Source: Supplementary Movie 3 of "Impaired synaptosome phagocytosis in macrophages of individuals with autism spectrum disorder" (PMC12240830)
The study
The authors take CD14+ blood monocytes from adults with autism spectrum disorder (ASD) and typically developed (TD) adults, differentiate them for 6 days into macrophages with GM-CSF or M-CSF, and measure how they take up synaptosomes purified from neurons made from healthy-control human iPS cells.

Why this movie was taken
It is one of the example recordings of the uptake assay, here M-CSF macrophages from one TD donor (TD19). The synaptosomes carry pHrodo Red, a dye that brightens in acidic compartments, but this file is the phase contrast channel (label "Ph"), so the dye is not seen; a Texas Red channel movie accompanies it. Single panel, grey, 20x objective, 800 x 600 pixels, scale bar 10 µm. Imaging started immediately after the labelled synaptosomes were added, at 37 °C and 5% CO2, one image every 9 min for 90 min (11 frames).

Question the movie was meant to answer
What do M-CSF macrophages from a TD donor look like and do during 90 min with added synaptosomes?

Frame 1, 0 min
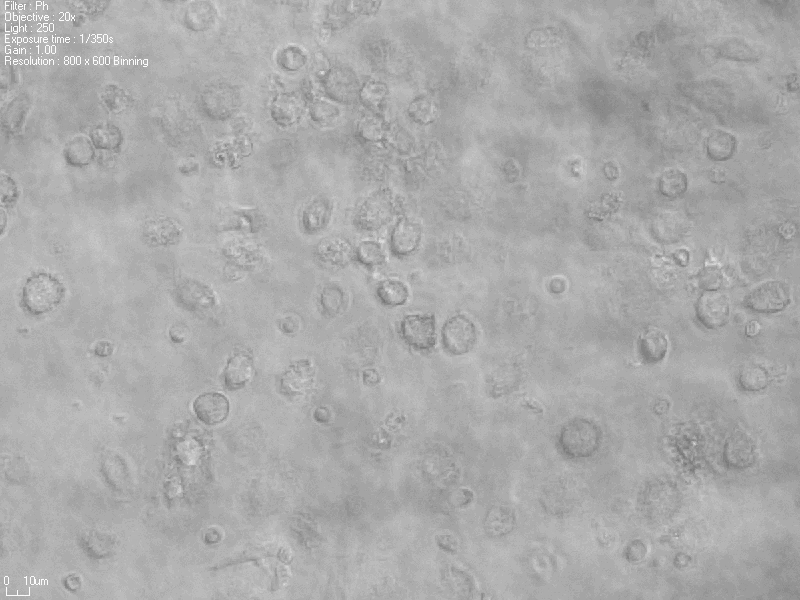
These are macrophages that CD14+ blood monocytes from a typically developed donor became over six days in M-CSF, a growth factor that acts through the receptor CSF1R. Synaptosomes, pinched-off nerve terminals, have just been added. In the body, macrophages and their brain relatives, microglia, clear such material: surface receptors bind it, actin pushes membrane around it, and the resulting phagosome acidifies as it fuses with lysosomes. pHrodo reports that last step, but in the companion channel; phase contrast shows only cell shape, surface and movement, so uptake cannot be read here.

At the start, the population is mixed and mostly rounded. Many cells are about 15-18 µm across, some smooth-edged and others with a rough, granular or fringed margin that suggests ruffles or short protrusions. A few are oval, and one near the lower edge extends a long thin process, as an adherent, polarised cell would. Fainter, granular outlines are probably flatter or out-of-focus cells. Round bodies of about 7-8 µm are too large for single synaptosomes, which are typically around 1 µm or less; they may be small leukocytes or dying cells. Irregular granular clusters could be debris, dying cells or clumped synaptosomes. Later frames can show which cells ruffle, spread or crawl.

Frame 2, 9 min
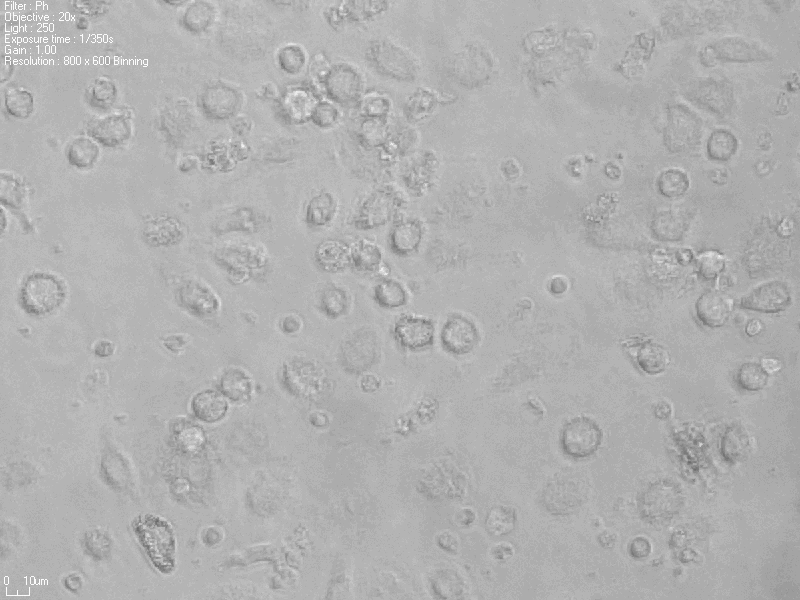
Over these first nine minutes a minority of macrophages reshape while most hold position, consistent with attached cells whose actin is remodelling at the edges. The angular cell at the centre rounds into an oval with a rough margin, while its smooth neighbour barely changes. Right of centre, one rounded cell now has a ridged fold along one side, probably a ruffle, though a neighbour or debris lying against it would look similar. Below and left of centre, an oval cell becomes rounder and shifts a few micrometres to touch its neighbour.

Faint, broad, polygonal cells are now clearer toward the upper right. The background also became more even, so focus or settling may explain this better than new spreading. A dark, granular cell about 25 µm long has appeared at lower left; it probably settled or drifted in, since macrophages usually crawl only about a micrometre per minute. Ruffling can accompany particle capture, but these cells could ruffle without synaptosomes, and no engulfment is resolved.

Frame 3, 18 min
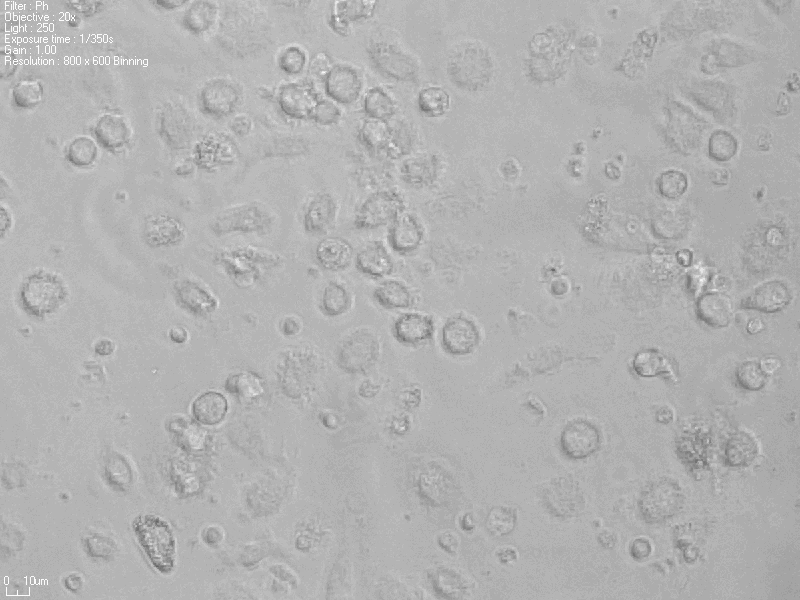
A few macrophages keep rebuilding their edges while most stay put, as expected if local actin assembly, rather than sustained crawling, drives most of the change. The folded cell right of centre now carries a tapered projection on the side opposite its earlier ridge. That favours a short-lived ruffle, with one fold collapsing as another forms, although a rolling cell carrying attached debris could look the same at 9-min sampling. Between this cell and the centre, a very flat, elongated cell now shows a thin process, probably a lamella or trailing tail, though focus may have helped reveal it.

Other cells change differently: the cell that had rounded up against its neighbour below left of centre is angular again, and an irregular, tailed cell above centre is now compact. The dark granular body at lower left has kept its position and outline, so it is probably inert or dying rather than an active macrophage. Particle capture may contribute to this remodelling, but no engulfment is resolved.

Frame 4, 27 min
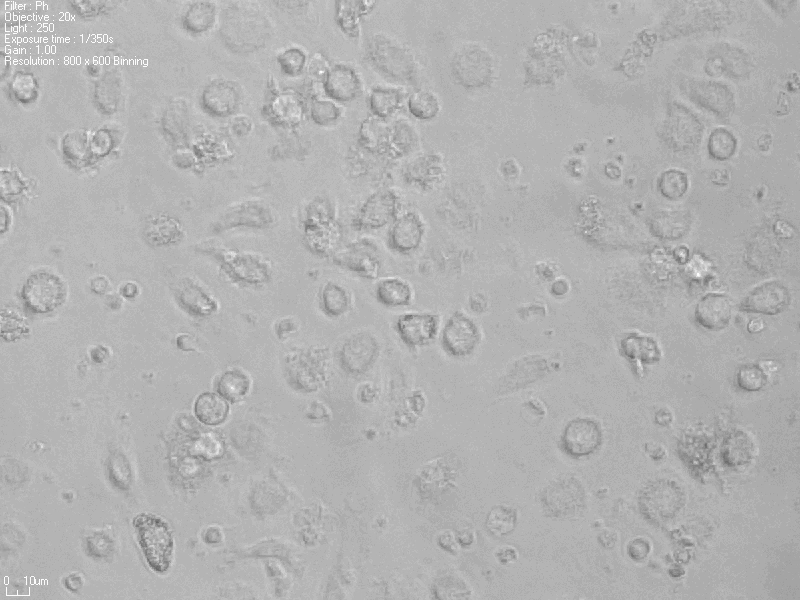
More macrophages now polarise and make contact, as expected if actin pushes one side out while myosin draws the rest in. Left of centre, an irregular cell has gathered into an oval with a thin process, and the flat cell just above it now tapers to one end. The flat cell right of centre has shortened from about 45 µm, counting its process, to about 33 µm and lost that process, supporting a real tail or lamella that has retracted. The cell touching its neighbour below left of centre is round again, so its shape changes look reversible.

The two round cells at upper left are now pressed together with a ragged margin around them. One may be spreading around the other, but overlap or simple adhesion would look similar. The folded cell's projection now points a different way, which fits either renewed ruffling or rolling with attached debris. At the left edge, a rough, fringed macrophage is back where a similar cell stood at 0 and 9 min, so it is probably moving in and out of view; farther down, a coarsely granular body has newly arrived beside a large round cell. No engulfment is resolved.

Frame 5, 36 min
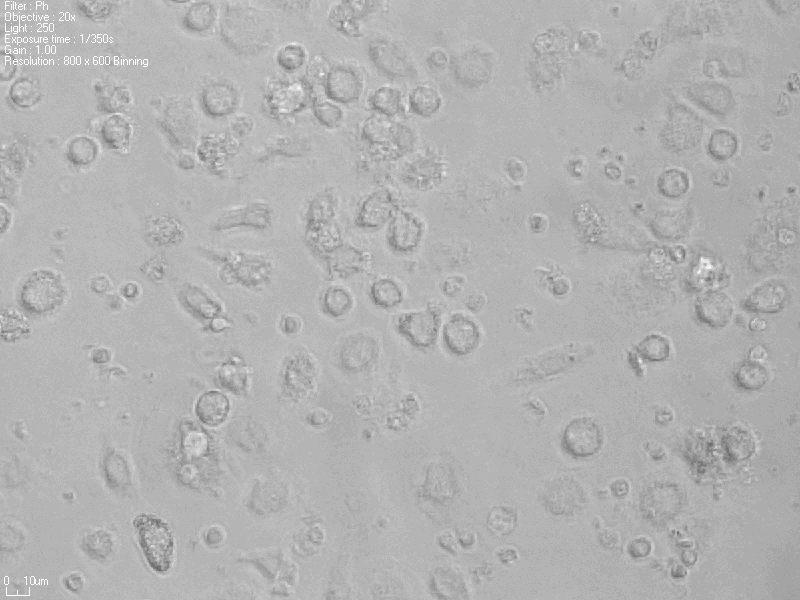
Contacts between these macrophages prove reversible, as expected for weakly adhering cells that keep turning over actin and their attachments. The two round cells pressed together at upper left have separated, their centres going from about 11 to 17 µm apart, so the earlier idea that one was spreading around the other loses support. The flat cell right of centre has lengthened again, from about 33 to 43 µm, suggesting a cycle of extension and retraction.

The folded cell now looks round, with a narrow, dark body at its side. This weakens my ruffle reading and favours attached debris or a neighbouring fragment, though a collapsed fold remains possible.

Left of centre, a small rounded body now abuts one end of an elongated cell. The crescent-shaped body just below has left its place, so it may have drifted or been drawn there; a bleb is another possibility. This could be particle capture, but it is far larger than one synaptosome and no engulfment is resolved.

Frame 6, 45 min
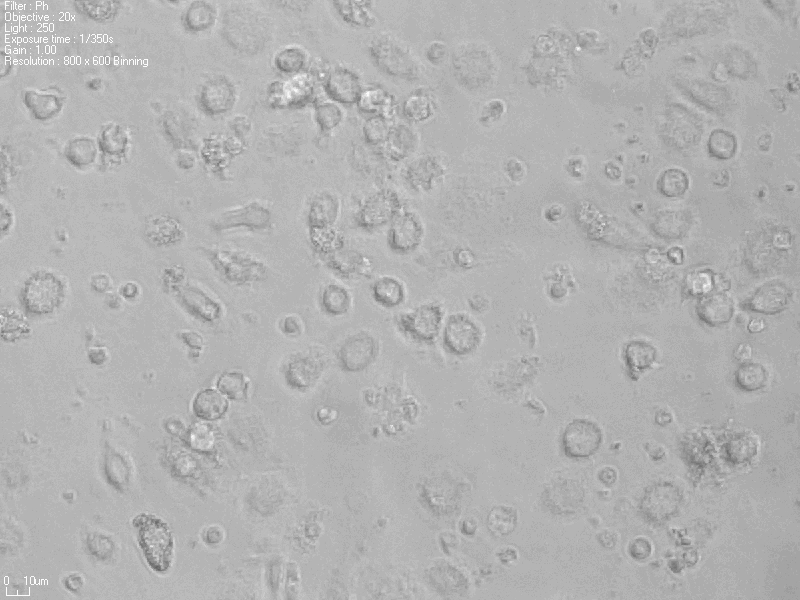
These macrophages make and break contacts quickly, so touching a particle does not mean capturing it. Left of centre, the small body that abutted the elongated cell is no longer there. An irregular body now lies just below, probably the same one released, which weakens my capture and bleb readings. The cell's other end now meets a granular cluster. The two cells at upper left touch again, so their separation was also temporary, while a nearby cell has become lobed and shifted about 10 µm, a plausible crawling speed.

The folded cell has moved about 8 µm toward its dark side body and again tapers to a point there. It may be pulling itself over attached material, but rolling would look similar. The flat cell nearby has shortened to about 27 µm, supporting repeated extension and retraction.

Below the centre, small bodies now form a looser ring roughly 20 µm wide. A thin macrophage may be gathering them. The companion channel at this time supports that, because bright pHrodo signal fills the ring, as acidified cargo in a living cell would, whereas loose debris should stay dim. Phase contrast alone resolves no engulfment.

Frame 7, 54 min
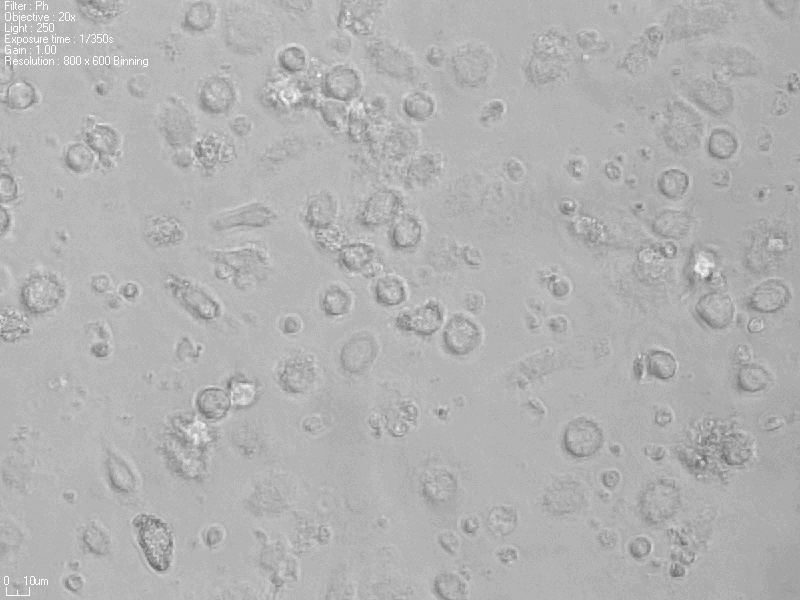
These macrophages keep cycling between extended and compact shapes, as expected if actin-driven protrusion alternates with myosin-driven retraction. The very flat cell right of centre lengthens again to about 33 µm, and faint lines run on to a granular patch; if that patch is its tip, the cell spans about 50 µm. Near the right edge, a pointed cell has withdrawn most of its tip and become oval. The lobed cell at upper left has rounded up and shifted about 10 µm back, to within a few micrometres of where it stood at 36 min. That is a reversal, so it does not show sustained crawling; probing, or swaying on a loose attachment, would fit.

The folded cell is round again, about 10 µm from its last position, with the dark body lying beside it across a narrow gap. This argues against my idea that it was pulling itself over that material and favours loose attachment.

Left of centre, the granular cluster now looks continuous with the elongated cell's end, so it may be held there, but overlap would look similar. Below the centre, the ring of small bodies persists at about 20 µm, and bright pHrodo signal still fills it in the companion channel, so a thin macrophage around acidified cargo remains the best reading. Phase contrast alone resolves no engulfment.

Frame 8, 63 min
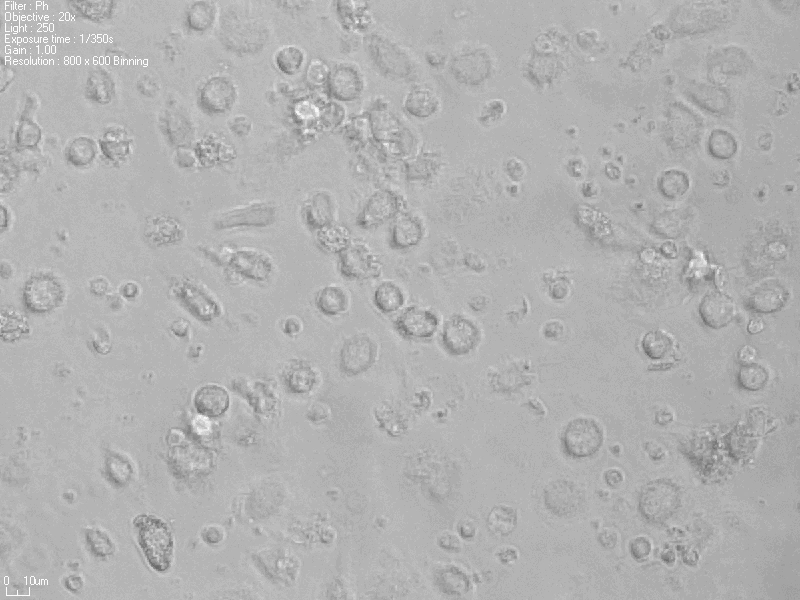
Retraction dominates in several macrophages over these nine minutes, probably as myosin contracts the cell body faster than actin extends the edge. The very flat cell right of centre has shortened to roughly 25 µm and become a rough, compact patch. Left of centre, a flat, irregular cell has gathered into an oval that leaves a thin process behind, and near the lower left a teardrop-shaped cell has drawn in most of its tail. At upper left, the formerly lobed cell now lies about 16 µm away with a thick process pointing back the way it came, as a crawling cell trailing its tail would.

The formerly folded cell has shifted about 9 µm, and the dark body now lies beneath it rather than at its side. Staying close while changing sides supports a tether or rolling with attached material, not ingestion. The granular cluster remains at the elongated cell's end, which makes holding more likely than chance overlap.

The granular mass at lower right has broadened, and the round cell within it is less distinct in phase contrast. The companion pHrodo channel shows two separate bright centres there, one in the granular mass and one in the round cell, so both are probably macrophages holding acidified cargo rather than debris and a dying cell. Phase contrast alone resolves no engulfment.

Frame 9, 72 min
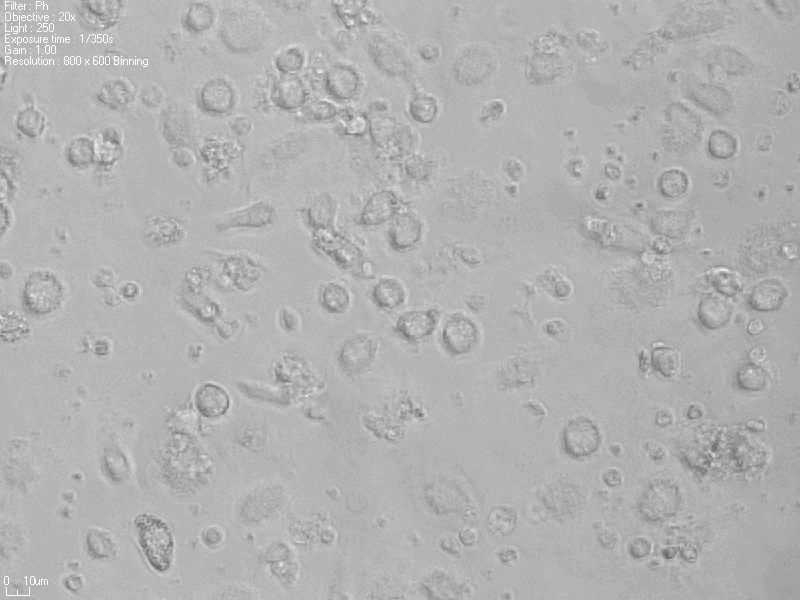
These macrophages now spread and polarise again, consistent with renewed actin-driven protrusion after the earlier contraction. Left of centre, the strap-shaped cell has become a wedge with one broad end and a narrow tail, the layout of a polarised crawling cell, although it has hardly moved. Its oval neighbour has lost its distinct tail and become a broader granular patch, probably by flattening. Farther down, an irregular cell has apparently stretched into a smooth, tapered shape beside a granular cell.

At the end of the other elongated cell, the granular cluster now stands out as a separate lobe, so it was probably held at the surface rather than swallowed. Nearer the centre, two rough cells now form one mass about 25 µm long; overlap or tight adhesion is likelier than fusion, which this view cannot establish.

The formerly folded cell has shifted again, and the dark body is back at its side, favouring loose attachment. No engulfment is resolved.

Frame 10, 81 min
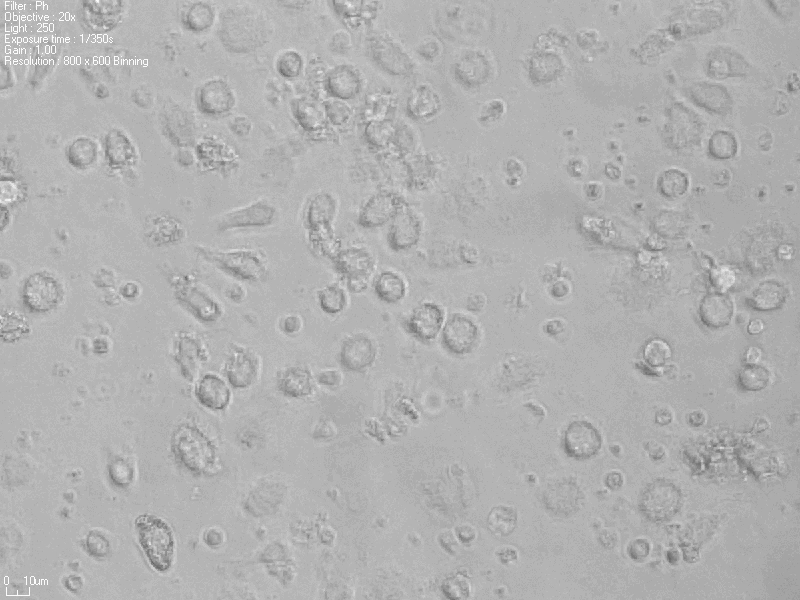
Several macrophages regain clear front-to-rear shape or draw in, so the cycle of protrusion and contraction continues late in the recording. Left of centre, the oval cell that had become a granular patch now has a rounded body with a narrow, pointed tail, which suggests its loss of tail was temporary. The wedge-shaped cell above barely changes, so polarity does not by itself mean crawling. At upper left, the rough cell has pulled off its smooth, round neighbour, leaving a gap of about 4 µm.

The 25-µm mass nearer the centre now resolves into a granular cluster and a rounded, rough cell that still lie side by side, supporting overlap or adhesion over fusion. Farther down, the smooth, tapered cell is gone from its place and rough oval cells now lie by the round cell; it may have contracted and moved, but its identity is uncertain at 9-min sampling. Below that round cell, a loose granular patch has gathered into a sharply outlined oval about 24 µm long, probably a spread macrophage drawing in.

The granular cluster at the elongated cell's end looks smaller and looser, so it is probably being shed or dispersing, although uptake of some fragments is possible. The formerly folded cell's dark body is beneath it again, consistent with tethering. No engulfment is resolved.

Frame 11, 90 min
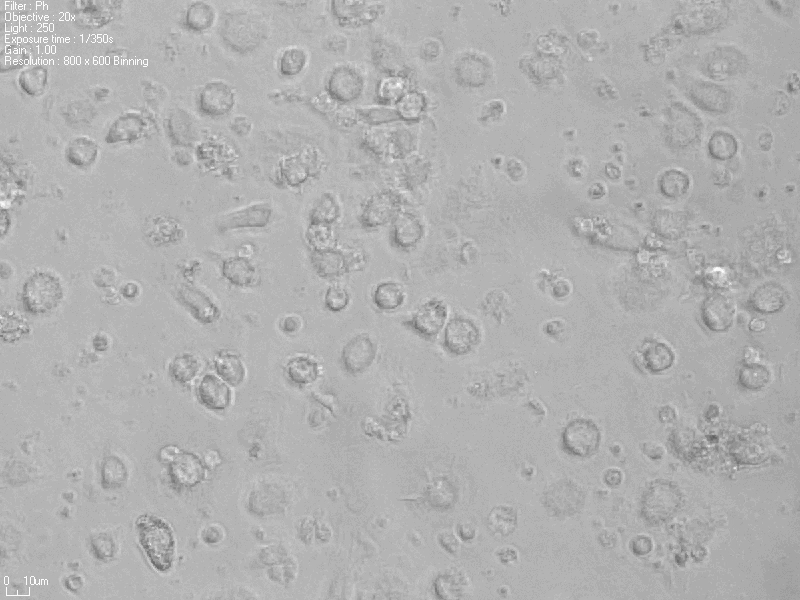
Over the last interval these macrophages again round up, polarise and change position, so remodelling has not settled by 90 min. Left of centre, the teardrop-shaped cell has drawn in most of its tail and become a compact oval with a small body beside it, probably by myosin-driven contraction; the wedge-shaped cell hardly changes. At upper left, the rough cell has moved about 10 µm farther from its smooth neighbour and become pointed, as a crawling cell would.

The granular cluster now sits across a narrow gap from the elongated cell, supporting release over uptake of the whole cluster. The formerly folded cell has a rough fringe and its dark body is no longer distinct; spreading over it, hiding it or ruffling could each explain this. Below centre, a faint flat cell has drawn in from about 24 to 14 µm and leaves fine radiating processes, so retraction fibres are likelier than new filopodia.

Across 90 min, phase contrast shows active, mostly local reshaping with reversible contacts. The companion channel supplies what it cannot. At 90 min, pHrodo is bright in the teardrop-shaped, rough upper-left and folded cells but not in the wedge-shaped or smooth upper-left cells, so acidified cargo has built up in some macrophages and not others.

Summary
Macrophages change shape as actin pushes their edges out and myosin draws them in; in other work the same machinery wraps membrane around particles, and the resulting phagosome then acidifies. These donor cells started mostly rounded, with smooth or rough margins (0 min). By 18-27 min a minority had polarised, ruffled or made contacts, while many round cells held their position to the end. A very flat cell right of centre repeatedly lengthened and shortened: about 45 µm with its process at 18 min, 33 at 27, 43 at 36, 27 at 45, at least 33 at 54 and roughly 25 at 63 min. Contacts were often reversible: two cells below left of centre touched at 27 and 45 min, the neighbour had left by 72 min, and three cells touched there at 90 min. One upper-left cell moved about 10 µm out and back between 36 and 54 min, then lay about 16 µm away with a trailing process at 63 min, probably by crawling. A granular cluster met an elongated cell at 45 min, stayed at its end, then loosened and lay across a gap by 90 min. Reshaping had not settled when the recording ended.

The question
Partly from this file, and better with its companion. Phase contrast shows what these M-CSF macrophages look like: a mixed population of round, rough, flat and elongated cells, many about 15-18 µm across (0 and 27 min). It also shows what they do: reshape locally, make and break contacts and occasionally crawl (27, 45, 72 and 90 min). It cannot show uptake, because single synaptosomes are too small. The companion pHrodo movie of the same field shows no clear signal at 0-9 min, 3 bright spots or cells at 18 min, 12 at 36, 24 at 54 and 42 at 81-90 min, mostly lying over cells. This indicates uptake and acidification, unevenly spread between cells, and fits the rise in pHrodo over about an hour reported for synaptosomes in mouse microglia (PMC12274743). Without untreated cells, none of the shape changes can be attributed to synaptosomes, and this donor and culture alone allow no comparison with ASD or GM-CSF cells. Better focus after 0 min may exaggerate early spreading.

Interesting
First, shape alone does not predict uptake. M2-polarised macrophages are often oblong in other cultures (PMC10855323), yet many here are smooth and round. Several of these, including the smooth neighbour at the centre, still lack pHrodo signal at 90 min, but other round cells become bright. The rough, mobile cell at upper left brightens from 36 min while its smooth partner stays dark, and the wedge-shaped cell stays dark despite its polarity. The difference between cells is clear; its cause is not. Viability dye, CD14/CD68 staining and pHrodo per tracked cell would test whether dark cells are dying, less activated or simply met fewer synaptosomes.

Second, the most ambiguous structures in phase contrast hold the strongest signal: the ring of small bodies below the centre and the granular mass at lower right, bright by 27 min. They are probably macrophages loaded with cargo. By contrast, the granular cluster at the elongated cell's end stayed dim and came away, while the cell itself slowly brightened. I am moderately confident that the whole cluster was not swallowed; whether fragments were is open. A membrane dye, a pH-independent synaptosome label and faster confocal imaging could distinguish these.

Third, the flat cell right of centre alternates between long and short, possibly through cycles of protrusion and contraction, and gains bright pHrodo spots only at 81-90 min. I am fairly confident of repeated change, but 9-min sampling cannot establish a rhythm. Imaging every 10-30 s with an actin reporter, with and without myosin or Arp2/3 inhibitors, would test this.

